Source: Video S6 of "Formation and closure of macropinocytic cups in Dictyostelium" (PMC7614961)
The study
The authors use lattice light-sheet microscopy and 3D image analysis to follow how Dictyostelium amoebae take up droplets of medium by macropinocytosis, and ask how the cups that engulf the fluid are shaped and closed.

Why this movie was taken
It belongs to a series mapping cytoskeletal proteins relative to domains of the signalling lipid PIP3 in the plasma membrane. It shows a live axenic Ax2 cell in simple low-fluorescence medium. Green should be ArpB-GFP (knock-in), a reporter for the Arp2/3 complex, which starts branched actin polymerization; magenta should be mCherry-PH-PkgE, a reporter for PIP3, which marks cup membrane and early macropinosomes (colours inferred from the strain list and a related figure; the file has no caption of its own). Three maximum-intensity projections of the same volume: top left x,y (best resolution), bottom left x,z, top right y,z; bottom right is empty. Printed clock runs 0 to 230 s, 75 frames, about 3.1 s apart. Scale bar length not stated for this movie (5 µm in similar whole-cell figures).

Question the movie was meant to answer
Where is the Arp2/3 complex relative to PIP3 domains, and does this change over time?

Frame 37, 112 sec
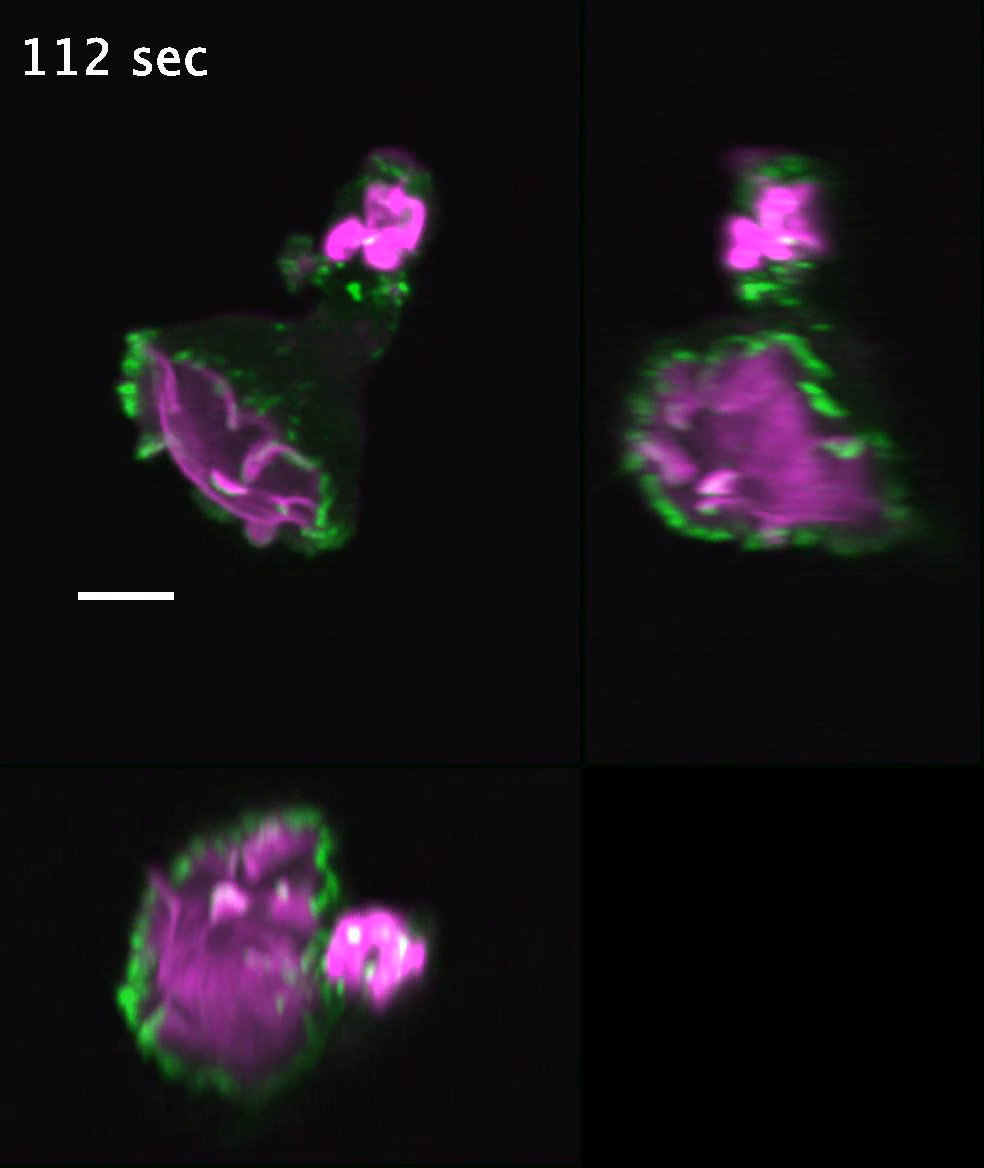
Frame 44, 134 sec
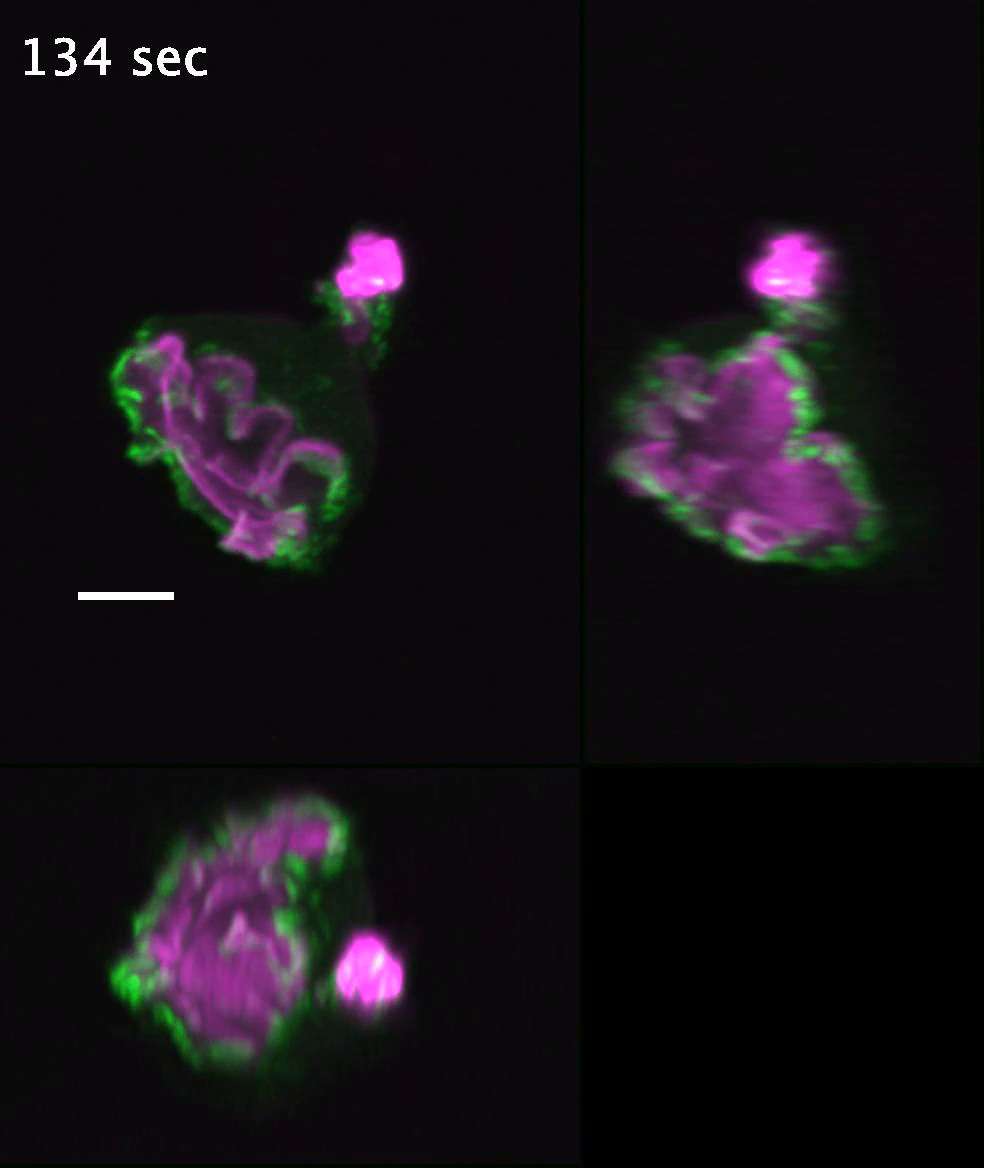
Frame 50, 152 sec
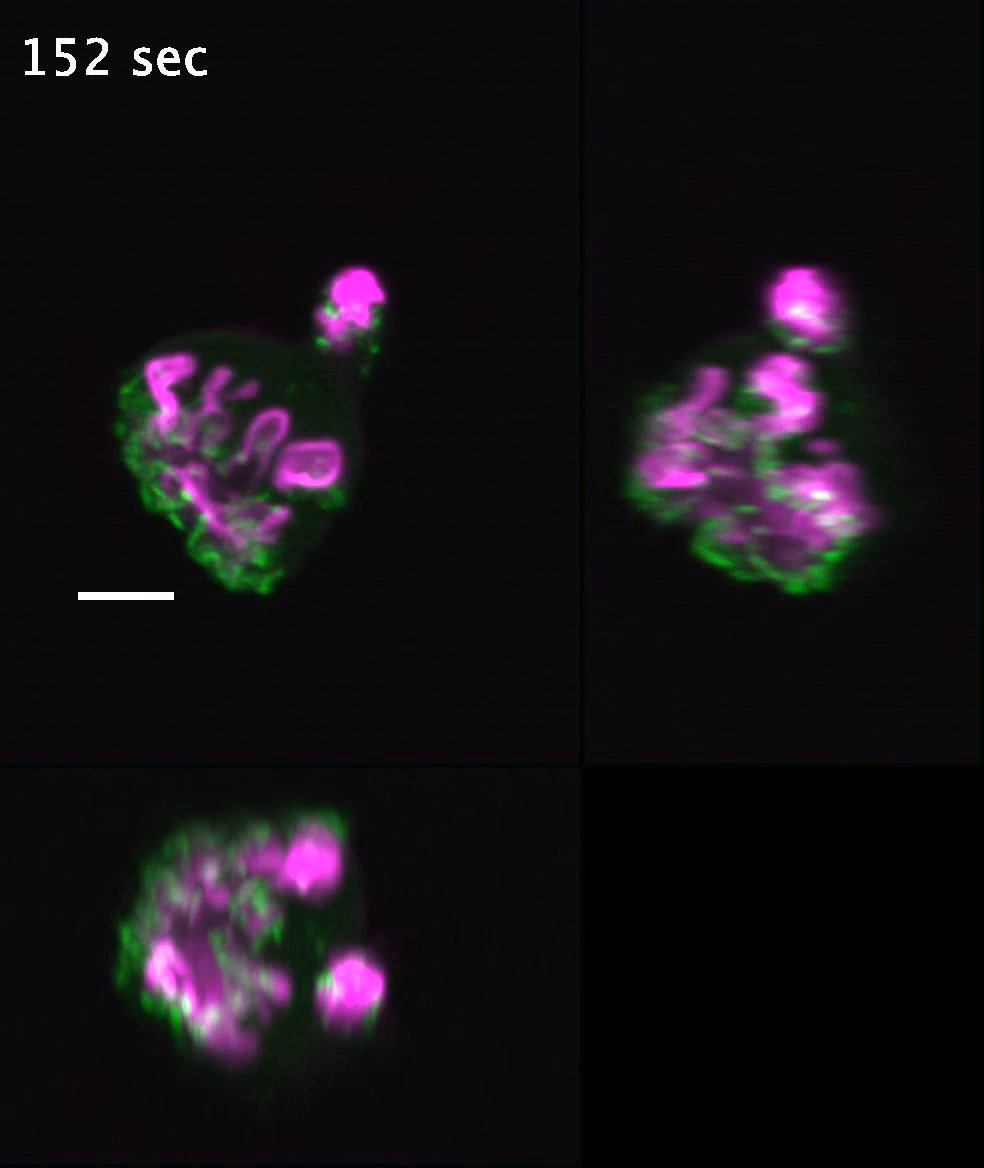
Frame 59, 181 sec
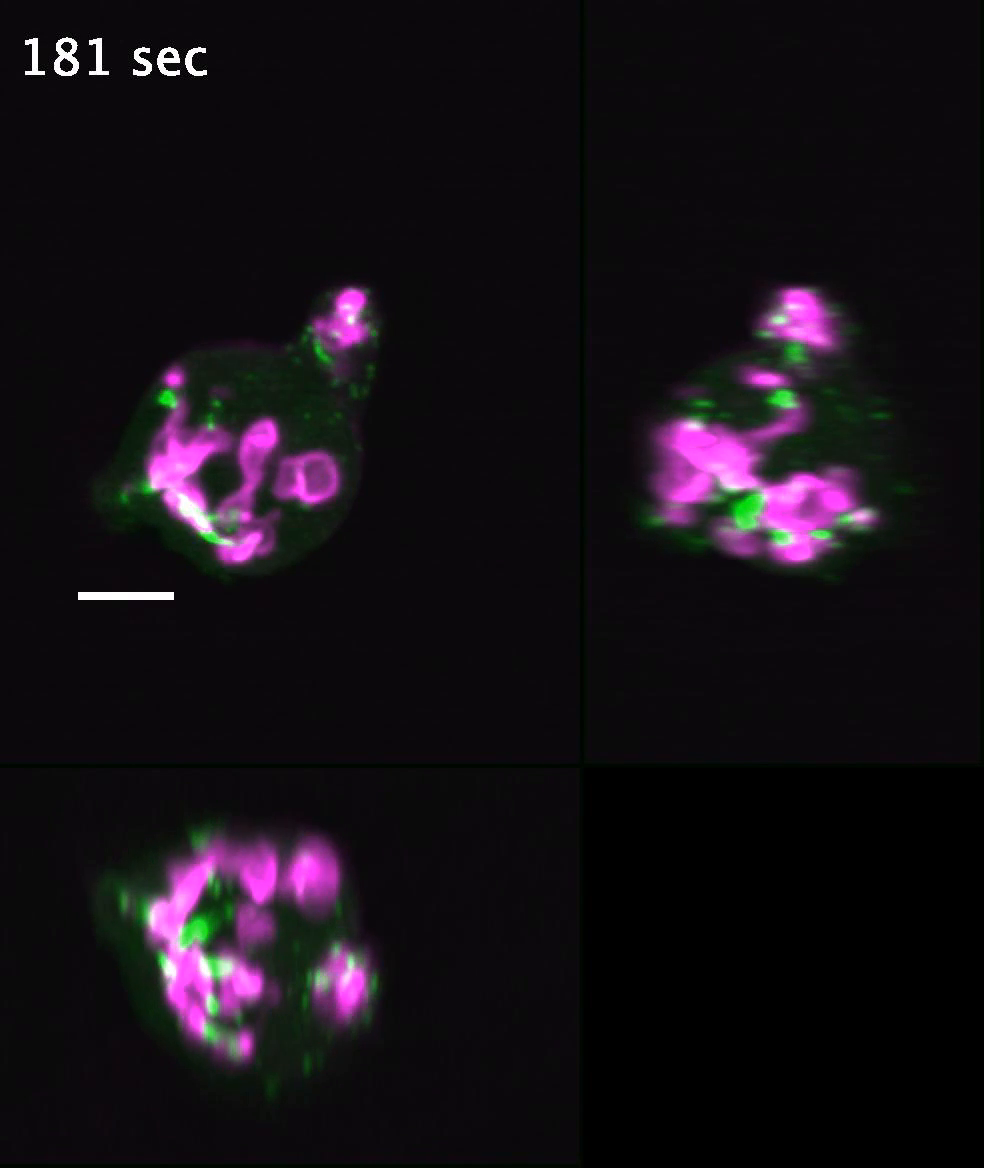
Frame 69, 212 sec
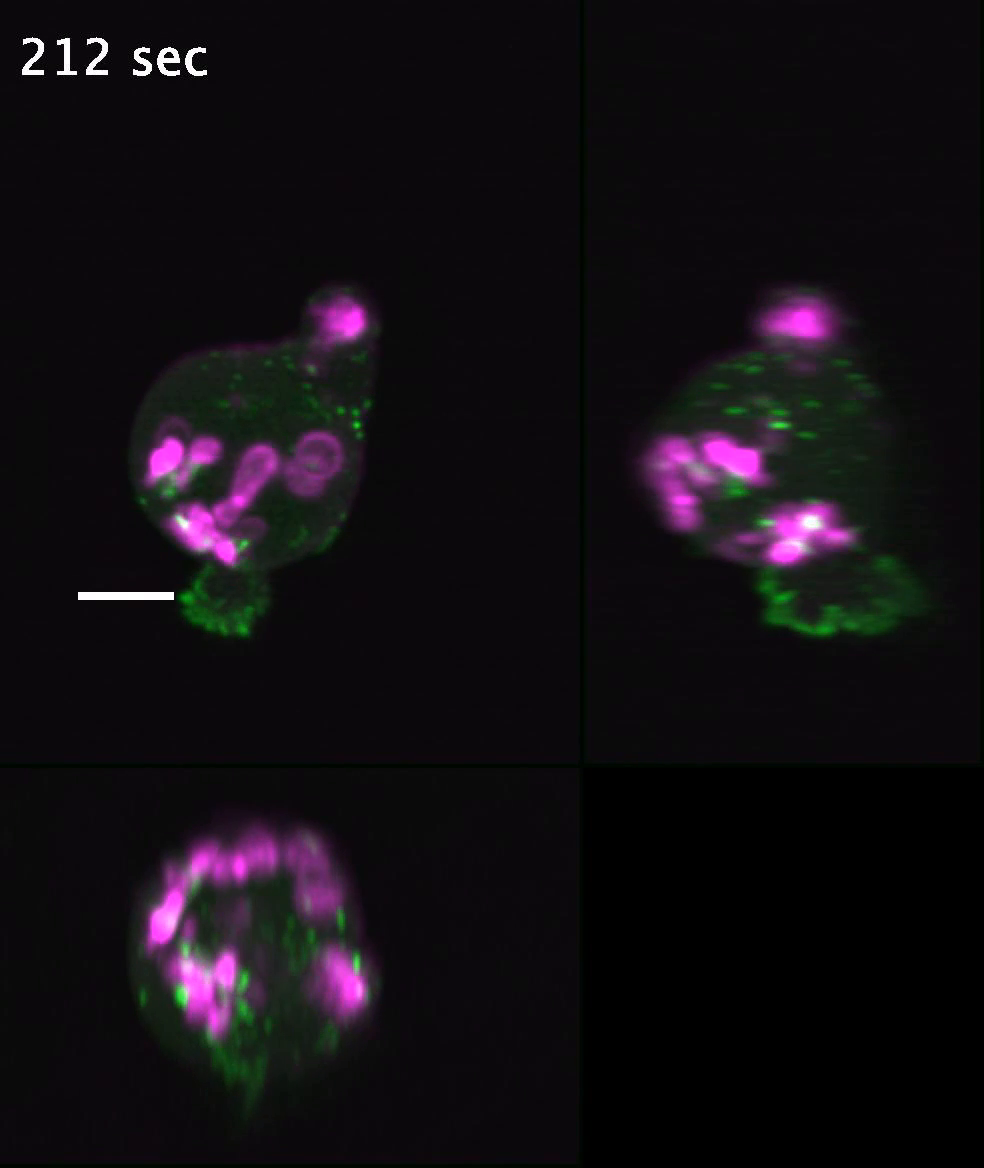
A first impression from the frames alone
One cup appears to use two closing modes: several pockets drawn in from its base, and one pocket closed at its lip. Seen: after the PIP3 domain nearly stops spreading, its body-facing lining deepens into about three neighbouring PIP3-lined loops (112-152 s). Only the edge pocket has ArpB extending across an open mouth (137-143 s), and its PIP3 outline closes by about 146 s. The neighbouring loop lengthens into a narrow shape and then a bulb on a stalk, with little ArpB at its tip. It stays bright for more than 50 s and rounds up only near the end. Known: the study behind this movie describes closure either at the lip, by inward actin polymerization, or at the base, by stretching and delamination of membrane. Inference: both modes may operate in one cup at the same time, so one PIP3 domain gives several macropinosomes. The side-by-side pockets could reflect buckling of excess lining in a stalled cup, ridges built by internal Arp2/3, or pulling from the cell body. The long-lived stalk would be an unresolved base-type closure.

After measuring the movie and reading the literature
One cup breaks into several drinking pockets
In one amoeba, one large drinking cup stops widening and folds into about three neighbouring pockets that become separate-looking bodies, and the branched-actin marker appears at the mouths of the two pockets tested (weaker and less certain in one), so this movie does not establish two closing modes in one cup.

Two tests that the claim needs cannot be run here: whether and when each pocket seals, and whether the stalk is an open tube. Both need the 3D volumes or a quenchable fluid dye. What follows concerns one cup in one cell.

Dictyostelium drinks by raising cups around patches of the lipid PIP3, with branched-actin assembly round the rim. The first reader proposed that this cup closes in two ways at once: several pockets drawn in from its base, and one sealed by Arp2/3 at its lip.

The shapes are real. The PIP3 patch grows until about 99 s, then nearly stops. Its lining deepens into about three loops. The edge loop looks closed by about 146-152 s; the next becomes a bulb on a stalk lasting about 55 s.

The contrast in mechanism is not established. I matched spots between the side views to estimate depth; an isolated vesicle gave one depth range in 2 of 2 frames. Of 37 ArpB points across the edge mouth, 31 allow the pocket's depth and 25 allow only that, which supports a lip there; but the brightest spots lie roughly 60-75 pixels deeper and only overlap in projection. The middle loop also has an ArpB spot between its arms in 6 of 6 frames (f45-50). All six allow the loop's near depth, but only one has a single solution. Evidence against my reading: this spot is weaker than the edge mouth's ArpB, the loop's tip at f46 fits only far depths, and no ArpB was resolved at bulb depth near the stalk foot. So the first reader's refuting condition, that pockets have their own ArpB-lined lips, is met only in part, for 2 of about 3 pockets and with uncertainty in one.

The simpler reading is a lobed cup that breaks up once its patch stalls. Video S4 is labelled 'complex cup closure' and the left cup of Video S5 goes through a similar sequence: 2 of 2 scored. The paper describes lobed cups releasing several macropinosomes almost simultaneously, basal then lip closure of one domain, and tethers of 10 s or more, and says its model leaves out multi-lobed cups. A simulation gives waist closure and patch splitting; a review says cups release one or several macropinosomes.

What is left as new is small: a lobed break-up seen with ArpB, with one long-lived stalk. Cause and mechanism are untested. I put the two-mode reading at one in five to one in four, and interest as low.

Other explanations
1. Two true modes at once (edge = lip, middle = base with a long neck). For: bulb and stalk like Fig 3D-E, little ArpB on the bulb, no ArpB shown at stalk depth near its foot, weaker middle-mouth ArpB. Against: an ArpB spot in the middle mouth in 6 of 6 frames, with ambiguous depth. About 0.25.
2. Some loops overlap only in projection. For: far-depth solutions for the middle loop at f46, f48, f50, f52 and f58. Against: 9 of 10 tip points allow the near depth, 5 only that, and the pockets later look separate. About 0.1.
3. Force that makes the folds (buckling, internal Arp2/3 ridges, pulling from the cell body): untested, as there is no tension or motor readout; compatible with any of the above. A weak ArpB arc over the middle dome at f41-44 is seen.
4. The stalk is a tether left after closure, not an open neck. The paper reports thin tethers of 10 s or more; this stalk lasts about 55 s and is about 1 um wide including blur. Cannot tell.

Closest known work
Nearest: PMC7614961 (opened, source). Same: stalled domain, neighbouring lobes, several bodies, bulb on a stalk, both modes in sequence in one domain. Left as new: only a description of a lobed break-up with ArpB as reporter and a stalk lasting about 55 s, in one cup. PMC7616836 (opened by keyword passages, review): cups split and fuse and most release one or several macropinosomes; no simultaneous-mode claim in the passages read. PMC8560551 (opened by keyword passages, model): waist closure while the open half continues, and patch splitting that fragments a ruffle; theoretical; it cites several macropinosomes within one cup (Bernitt 2017, not opened). PMC5154761 and PMC8355319 (search openings only): Scar ring round PIP3 patches; macropinosomes from several ruffle shapes.

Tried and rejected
Box-wise depth bounds were too ambiguous for the middle loop; per-spot matching narrowed but did not remove this. The matching was checked on the isolated upper macropinosome: one depth range per frame in 2 of 2 frames (z 192-215, 200-219). Sampled frames show no repeats (change 1.6-3.8, every fourth frame); the 2 px offset between side views was corrected. The brightest mouth spot and the stalk-foot ArpB were first read as lip signal and dropped because of their depth. PIP3 brightness was not used as a closure clock because of saturation.

